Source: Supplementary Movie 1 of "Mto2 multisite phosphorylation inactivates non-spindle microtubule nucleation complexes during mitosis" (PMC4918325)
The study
The authors use microscopy, biochemistry and genetics in Schizosaccharomyces pombe to ask how cytoplasmic microtubule nucleation is regulated through the cell cycle. They focus on the Mto1/2 complex (proteins Mto1 and Mto2), which binds and recruits the γ-tubulin complex.

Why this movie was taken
It follows Mto2 over time in live mto1[NE] cells, where Mto1 lacks its C-terminal half, including the regions that target it to spindle pole bodies and microtubules. NE stands for nuclear envelope. Mto1[NE] and Mto2-GFP are both mildly overexpressed from the nmt81 promoter. Left panel: Mto2-GFP, inverted grey (dark = signal). Middle: mCherry-tubulin (mCh-Atb2, microtubules), inverted grey. Right: merge, Mto2-GFP green, tubulin magenta. Each frame is a maximum projection of 8 Z-sections from a spinning-disk confocal microscope, 3 min apart, 52 frames (about 2.5 h); no clock is printed. The sequence starts in late G2 and covers a cell division. Scale bar probably 5 µm (stated for the matching figure).

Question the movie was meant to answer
Does Mto2-GFP localization change over the cell cycle in these cells, and if so, when and how?

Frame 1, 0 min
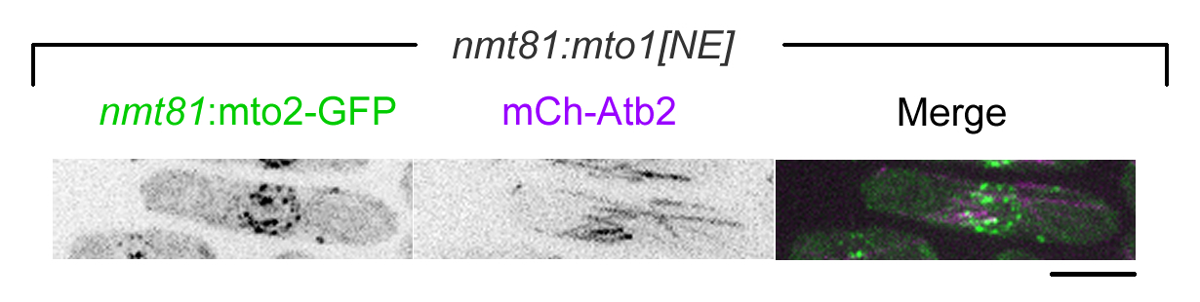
This fission yeast cell is in interphase, with Mto2 concentrated on its nuclear envelope while an array of cytoplasmic microtubules runs along its long axis. From other work, Mto1 and Mto2 form multimeric complexes that bind the γ-tubulin complex and switch on its nucleating activity. They normally do so at spindle pole bodies, along existing microtubules, at the nuclear envelope and, during division, at the equator. The resulting bundles help position the nucleus and carry polarity factors to the cell tips. When the cell enters mitosis, this array gives way to an intranuclear spindle, since the envelope stays closed. Mto1[NE] has lost its pole-body and microtubule targeting, so the nuclear envelope becomes the place to watch whether Mto2 stays with its partner through the cycle.

Mto2-GFP now forms many discrete puncta around the mid-cell nucleus; those apparently inside its outline probably lie on its upper or lower face, flattened by projection. A weaker haze fills the cytoplasm, presumably Mto2 not assembled into puncta. Several microtubules extend from the nuclear region toward the tips, with the densest tubulin beside the nucleus, consistent with nucleation there, though one frame cannot show growth. The long cell, single nuclear cluster and absence of a spindle or septum fit late G2.

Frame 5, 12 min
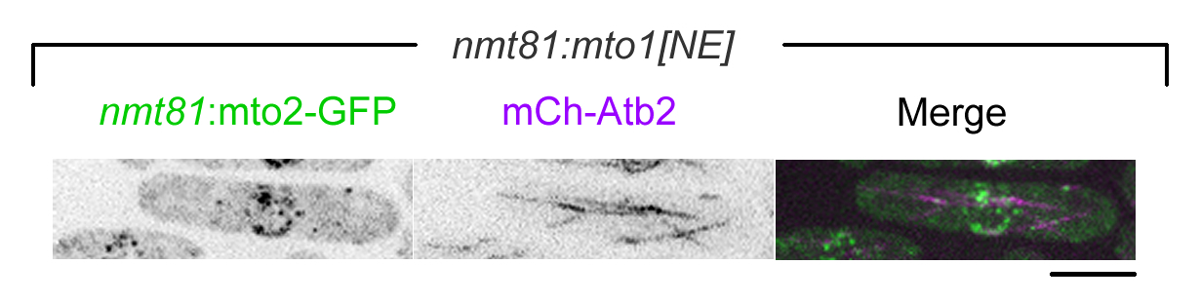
The cell is still in interphase: it keeps Mto2 on the nuclear envelope while it rebuilds its microtubule array around it. Microtubules differ in number, position and length at nearly every 3-min sample. In other work, interphase microtubules grow to the tips and shrink back within minutes, so much of the array has probably turned over. No short, bright intranuclear spindle has appeared.

The Mto2 puncta still outline the nucleus but rearrange along it, and now look sparser and more clustered on one side, near a long bundle. That is too close to the frame-to-frame variation to call a loss.

A few puncta lie away from the nucleus. At 9 min a short row coincided with the thickest bundle, just beside the envelope. These may be complexes that left the envelope with microtubules they had nucleated, though chance overlap in projection is possible. That bundle's off-nuclear position also makes tubulin density a weaker guide to nucleation sites than I suggested earlier, since bundling alone raises it.

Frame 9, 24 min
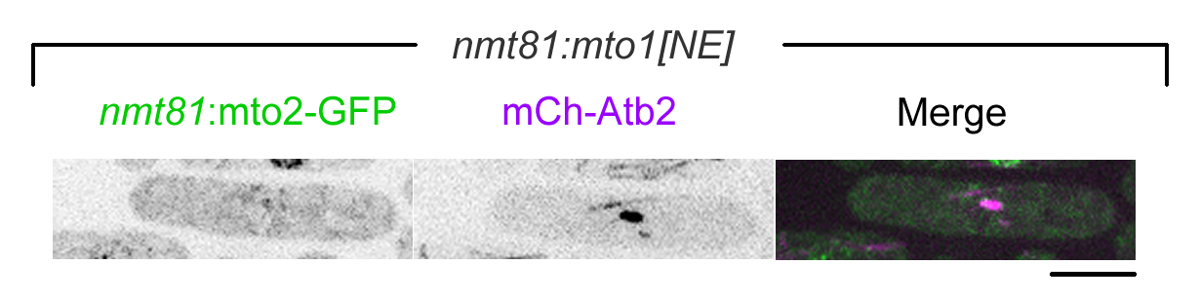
The cell enters mitosis, and Mto2 leaves the nuclear envelope as it does so. The puncta weaken by 15-18 min while interphase bundles still run through the cell. They are sparse at 21 min, when a compact tubulin focus appears at the nucleus, probably the nascent spindle. By 24 min that focus has become a short, bright spindle, and only faint Mto2 specks remain. Mto2 loss thus starts before a spindle is visible.

The cytoplasmic array has collapsed to a few short remnants and diffuse tubulin now fills the cell, as expected if polymer has been released as subunits. The spindle grows regardless; in other work its γ-tubulin complexes are anchored at the pole bodies independently of Mto1/2.

The Mto2 haze persists, and a neighbouring cell keeps its strong perinuclear signal, so dispersal fits better than bleaching or wholesale degradation. Mitotic phosphorylation may be breaking up Mto1/2 complexes, shutting off cytoplasmic nucleation, but Mto1 is not imaged, so it could also have left the envelope.

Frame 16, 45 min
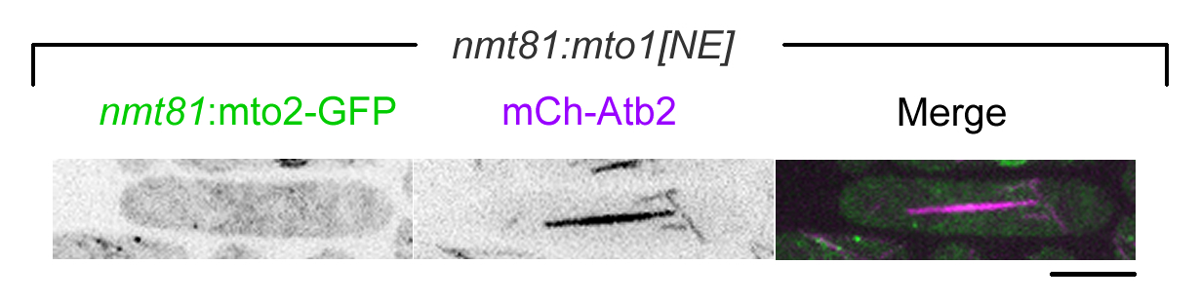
The cell passes through mitosis into anaphase B with Mto2 still dispersed. The spindle lengthens slowly from about 1.4 to 3.3 µm by 36 min, then more than doubles to about 7.5 µm by 45 min (using the 5 µm bar). In other work, this fast phase comes from motors sliding antiparallel microtubules apart while their plus ends grow in the midzone. The spindle's thinner ends at 45 min fit that bundled overlap.

Mto2 forms no clear puncta on the envelope, poles or spindle. In another movie of this study, wild-type Mto2-GFP marks both spindle poles, so the bare poles here fit Mto1[NE]'s lost pole targeting. At 30 min the haze spares the nuclear region, so the released protein stays mainly cytoplasmic. Neighbouring cells keep their puncta, which again argues against bleaching.

Cytoplasmic microtubules are almost absent from 27 to 39 min. Short ones appear at 42 min, most clearly beyond one spindle end, with fainter stubs beside the spindle's other half, and by 45 min form a small array mainly near that end. In other work, Mto1 lacking its C-terminal motif supports no astral microtubules [PMC2989437], so these need not grow from the pole. Nucleation is probably resuming as mitotic kinase activity falls, perhaps through Mto1/2 assemblies too small or few to see; an Mto2-independent source remains possible.

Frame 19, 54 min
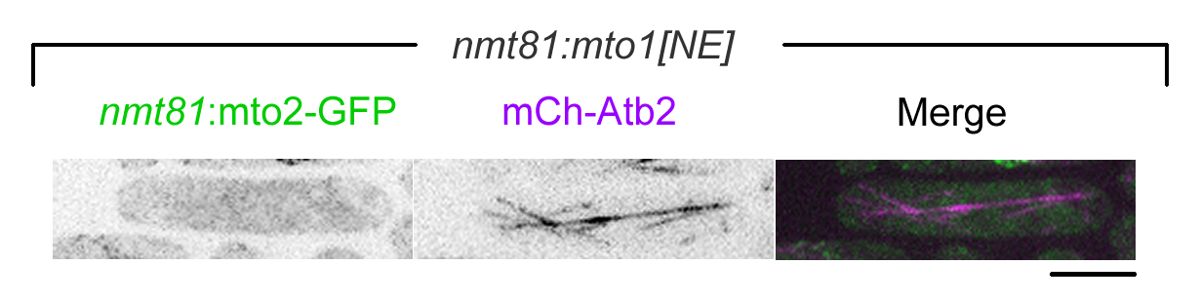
The cell drives anaphase B almost to its full extent and rebuilds a cytoplasmic array, while Mto2 still has not returned to the envelope. The spindle reaches about 10 µm at 48 min and 12 µm at 51 min, roughly 0.7 µm/min. By 54 min it is about 13 µm, though crossing microtubules obscure one end. Its dense middle shrinks to about 2 µm, as expected if sliding outpaces growth of the antiparallel overlap.

Short cytoplasmic microtubules lie along both halves of the cell by 48 min, and longer ones follow, several crossing near one spindle end at 54 min. Nucleation has therefore recovered further without visible Mto2 assemblies on the envelope. A few faint Mto2 specks near converging microtubules at 51 min could be small active complexes, but they do not persist.

The Mto2 haze is paler near one spindle end at 48 min, probably a daughter nucleus excluding it. Restored nucleation and puncta reassembly thus appear separable, unless small complexes escape detection.

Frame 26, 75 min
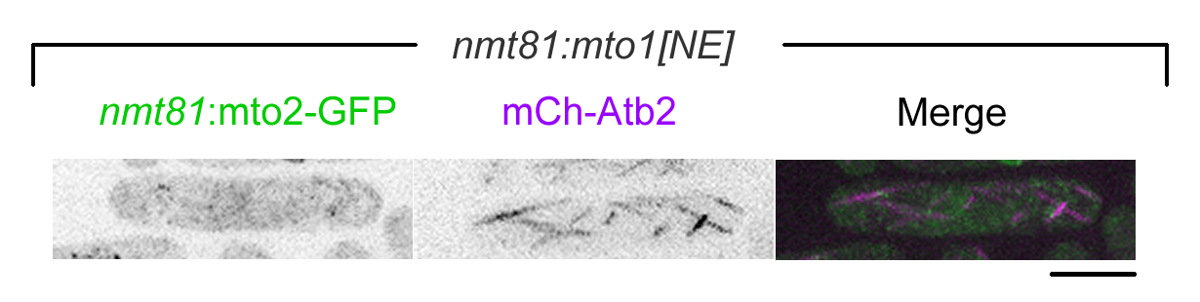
The cell exits mitosis, dismantling its spindle and filling both halves with cytoplasmic microtubules, while Mto2 begins to form puncta again, mostly at the daughter nuclei. The roughly 13 µm spindle is gone by 57 min, as expected once sliding ends and its overlap is disassembled. Shorter, variably angled bundles replace it and change at every sample, so nucleation continues.

In other work, Mto1/2 at the equator builds a post-anaphase microtubule array, and Mto1 lacking its C-terminal motif makes sporadic microtubules at scattered sites instead [PMC2989437]. The disorder here fits that loss: only a transverse bundle at mid-cell at 60 min resembles an equatorial array, and it does not persist.

The first distinct Mto2 punctum sits at one daughter nucleus at 66 min, with weaker ones elsewhere. From 69 to 75 min most stronger puncta lie in or beside the two paler zones that mark the daughter nuclei near the tips. They are few and change at every sample, so none yet outlines a nucleus. Complexes are probably starting to reassemble and dock on the envelope, with reversal of mitotic phosphorylation lagging behind spindle disassembly. The already persistent array strengthens the case that nucleation can recover before conspicuous nuclear-envelope puncta, though its nucleators remain unidentified.

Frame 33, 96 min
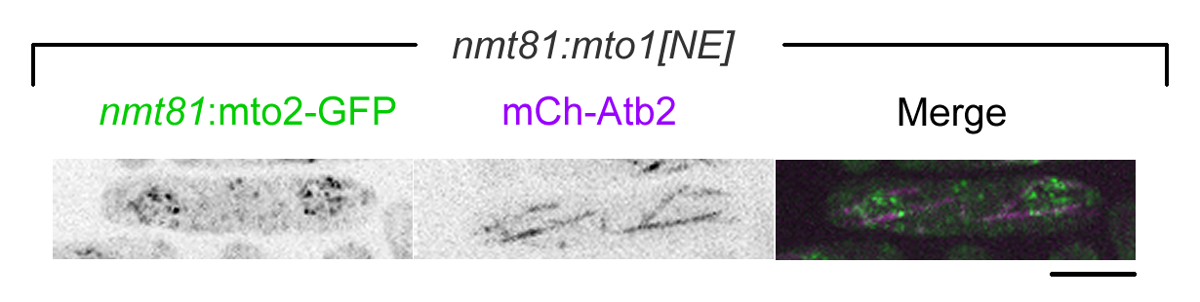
The two daughter compartments rebuild Mto2 assemblies on their nuclear envelopes, completing the dispersal-and-return cycle. The return is progressive: at 78-81 min small puncta already lie mostly around both daughter nuclei, by 84 min they are brighter and border each nucleus, by 87 min they trace much of each rim, and strong clusters persist from 90 to 96 min. The signal rises nearly in step in both halves, which suggests a shared cell-cycle signal, probably dephosphorylation that lets Mto1/2 multimerize again. Renewed binding of Mto1[NE] to the envelope could contribute too.

Conspicuous envelope clusters thus appear about 27 min after the spindle vanished, as the end of a build-up that began with the sparse puncta of the previous interval. The microtubule array shows no obvious jump as they strengthen; it was already well populated, which supports separating nucleation recovery from conspicuous puncta, though small complexes remain possible.

Microtubules now form two arrays that approach mid-cell but do not clearly cross it, with long, near-axial bundles beside each nucleus at 96 min. A septum probably separates the compartments, but it is not labelled. A few Mto2 specks lie between the nuclei, without forming an obvious equatorial ring.

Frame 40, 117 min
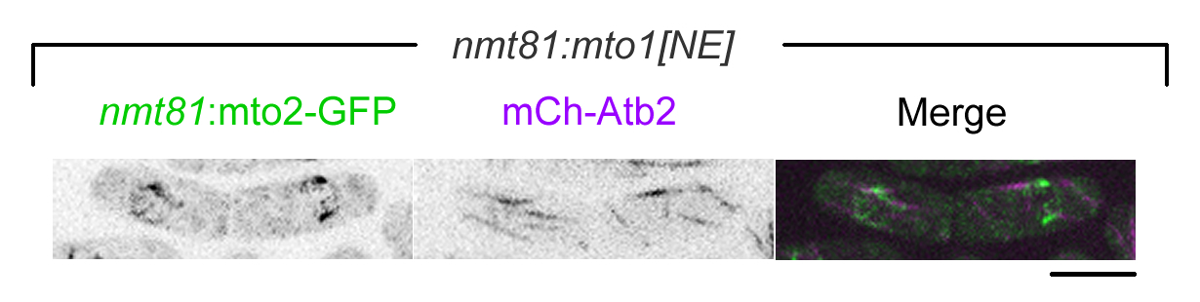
The two daughters are now separating, each entering its own interphase with Mto2 established on its nuclear envelope. The parent stays nearly straight through 114 min, then kinks at mid-cell by 117 min, where a thin line divides the compartments. In other work, such bending comes as enzymes digest the septum and surrounding wall unevenly and turgor pushes the new ends outward. This supports the septum inferred earlier.

Short transverse or oblique microtubules, about 1-2 µm long, lie against one face of the division plane from 102 to 111 min. They may be growing along the new wall, or a little equatorial nucleation may persist despite Mto1[NE]'s lost targeting; a Mto2 speck beside them at 108 min is too brief to decide. At 117 min the faint Mto2-GFP at the plane could be a little protein or simply abutting daughter ends.

Mto2 puncta rearrange but never disperse. They trace much of one nuclear rim at 108 min, then merge or cluster into fewer, stronger patches by 114-117 min. Some patches lie along microtubule bundles, including one curving over a nucleus at 114 min, so bundles may be gathering complexes along the envelope, or complexes may nucleate there. Each daughter's array keeps remodelling without clear growth, so denser Mto2 clustering does not obviously bring more microtubules.

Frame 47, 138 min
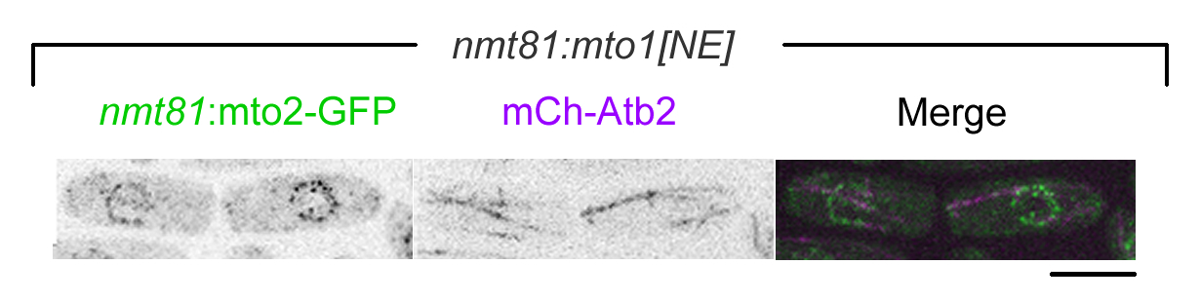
The daughters finish separating and settle into independent interphases, each keeping Mto2 on its nuclear envelope. The dividing line opens into a gap by about 123 min, and the facing ends round up as turgor pushes out the new walls. In other fission yeast cells S phase roughly coincides with septation, so both are probably in early G2.

The dense Mto2 patches of 117 min were transient: separate puncta reappear by 120-123 min, and later clumping also comes and goes. The daughters have similar numbers of puncta at 123-126 min, but from 132 min one daughter's puncta fade to about half their signal at 126 min, while its cytoplasmic haze hardly changes. By 138 min puncta still trace much of each rim, more faintly in that daughter. Unequal inheritance alone would not produce such a late difference; exchange with the cytoplasm, declustering, or a nucleus shifting in depth could.

Microtubule bundles change orientation and length between samples, one curving over a nucleus at 120-123 min. The fainter daughter's array does not visibly thin as its puncta weaken. The brighter ring has roughly a dozen puncta but its cell only a few bundles, so many puncta probably lack a lasting microtubule, although bundles can hide several.

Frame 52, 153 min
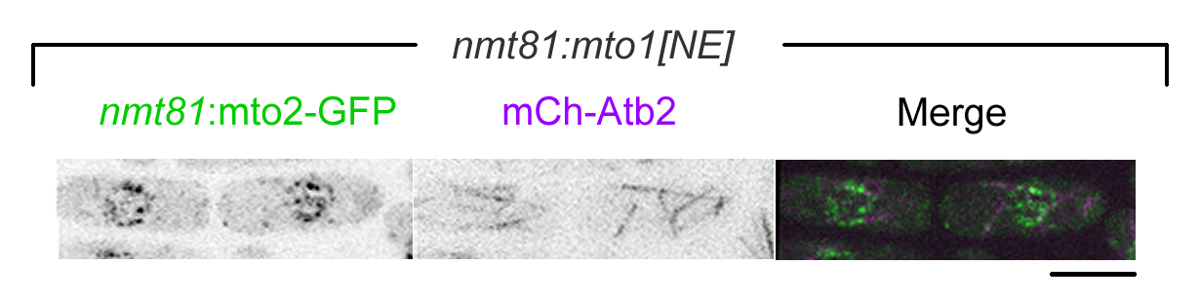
Both daughters hold the interphase state to the end of the movie, with Mto2 on the nuclear envelope and neither a spindle nor another dispersal in sight. The daughter with the fainter ring recovers: its puncta are weakest at 141 min, strengthen from 144 min and by 153 min rival its sister's. Its haze barely changes meanwhile, so its puncta fluctuate in interphase without a mitosis-like loss. Clustering of existing complexes, exchange with the cytoplasm or a shift in nuclear depth could each explain this.

The sister's microtubules reorganize at every sample. A bent bundle follows its nucleus at 141 min, overlapping a row of Mto2, consistent with nucleation or capture at the envelope. One oblique bundle dominates at 147 min, and several short, variably angled ones replace it by 153 min. Mto1[NE]'s lost microtubule targeting may contribute to this disorder.

Overall, Mto2 assemblies leave the envelope around mitotic entry. Sparse puncta return to the daughter nuclei from about 66-69 min, and strong clusters about an hour after the loss, well after spindle disassembly. This fits cell-cycle control of Mto1/2 assembly, but localization alone cannot show the mechanism.

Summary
In this fission yeast cell, Mto1/2 complexes, known from other work to activate γ-tubulin complexes, probably promote microtubule nucleation from the nuclear envelope during interphase. From 0 to 12 min, Mto2 puncta surround the nucleus and a changing cytoplasmic microtubule array fills the cell. The puncta weaken from 15-18 min and are nearly gone by 24 min, when the array has collapsed and a short spindle has formed. The spindle presumably relies on pole-body γ-tubulin complexes that do not need Mto1/2. It elongates to about 13 µm by 54 min and is gone by 57 min. Cytoplasmic microtubules reappear from 42 min and fill both halves by 57 min, before Mto2 puncta return. Sparse, changing puncta appear from about 66 min, mostly at the daughter nuclei, build up through 81-84 min and are strong by 90 min. Short transverse microtubules lie against the division plane at 102-111 min. The daughters separate at about 117-123 min and keep perinuclear Mto2 through 153 min, although one daughter's puncta fade and recover between 132 and 153 min. Cell-cycle phosphorylation probably drives the dispersal and reassembly. This movie does not measure it, but in another movie of the study phosphomutant Mto2 keeps puncta around the nucleus beside a mitotic spindle, where wild-type Mto2 marks only the poles.

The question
Yes: Mto2-GFP localization changes with the cell cycle, and for this cell the movie shows it clearly. Mto2 forms nuclear-envelope puncta in interphase (0-12 min), loses them around mitotic entry (15-24 min), and stays largely dispersed in the cytoplasm through spindle elongation and disassembly (24-57 min). Sparse puncta return to the daughter nuclei from about 66-69 min, and envelope clusters re-form at 84-90 min and persist to 153 min. Recovery, together with neighbours that kept their puncta during the dispersal, argues against bleaching. The movie answers "how" only in part: it shows dispersal and reassembly, but not whether Mto2 leaves Mto1, complexes fall apart, or Mto1[NE] leaves the envelope. It follows one division, with mild overexpression.

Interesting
First, cytoplasmic microtubules return at 42-48 min, about 20-25 min before the first puncta at the daughter nuclei and 40 min before strong envelope clusters. They are clearest beyond one spindle end, although Mto1 without its C-terminal motif supports no astral microtubules in other work [PMC2989437]. Small Mto1/2 complexes could be responsible, since free Mto1/2 puncta can each nucleate a microtubule [PMC3989768]; another nucleator, or microtubules escaping the spindle late in mitosis, is also possible. I am confident of the order, not the source. Track growing plus ends and γ-tubulin at faster sampling, and inactivate Mto2 conditionally in anaphase.

Second, Mto2 puncta weaken at 15-18 min, before a spindle is visible, while interphase bundles persist. Complex loss may help cause array collapse rather than follow it. I am moderately sure, given 3-min sampling. Image phosphomutant Mto2 through mitotic entry in mto1[NE] cells, faster and with a pole-body marker, and test CDK inhibition.

Third, puncta apparently outnumber bundles in the daughters, and puncta brightness does not track array density (90-153 min): one daughter's puncta lose more than half their signal by 141 min and recover, with no matching change in its microtubules. Many complexes may be inactive, or tubulin may be limiting. Confidence is low, because bundles hide individual microtubules and nuclear depth could alter brightness. Count nucleation events per punctum with γ-tubulin and plus-end markers.

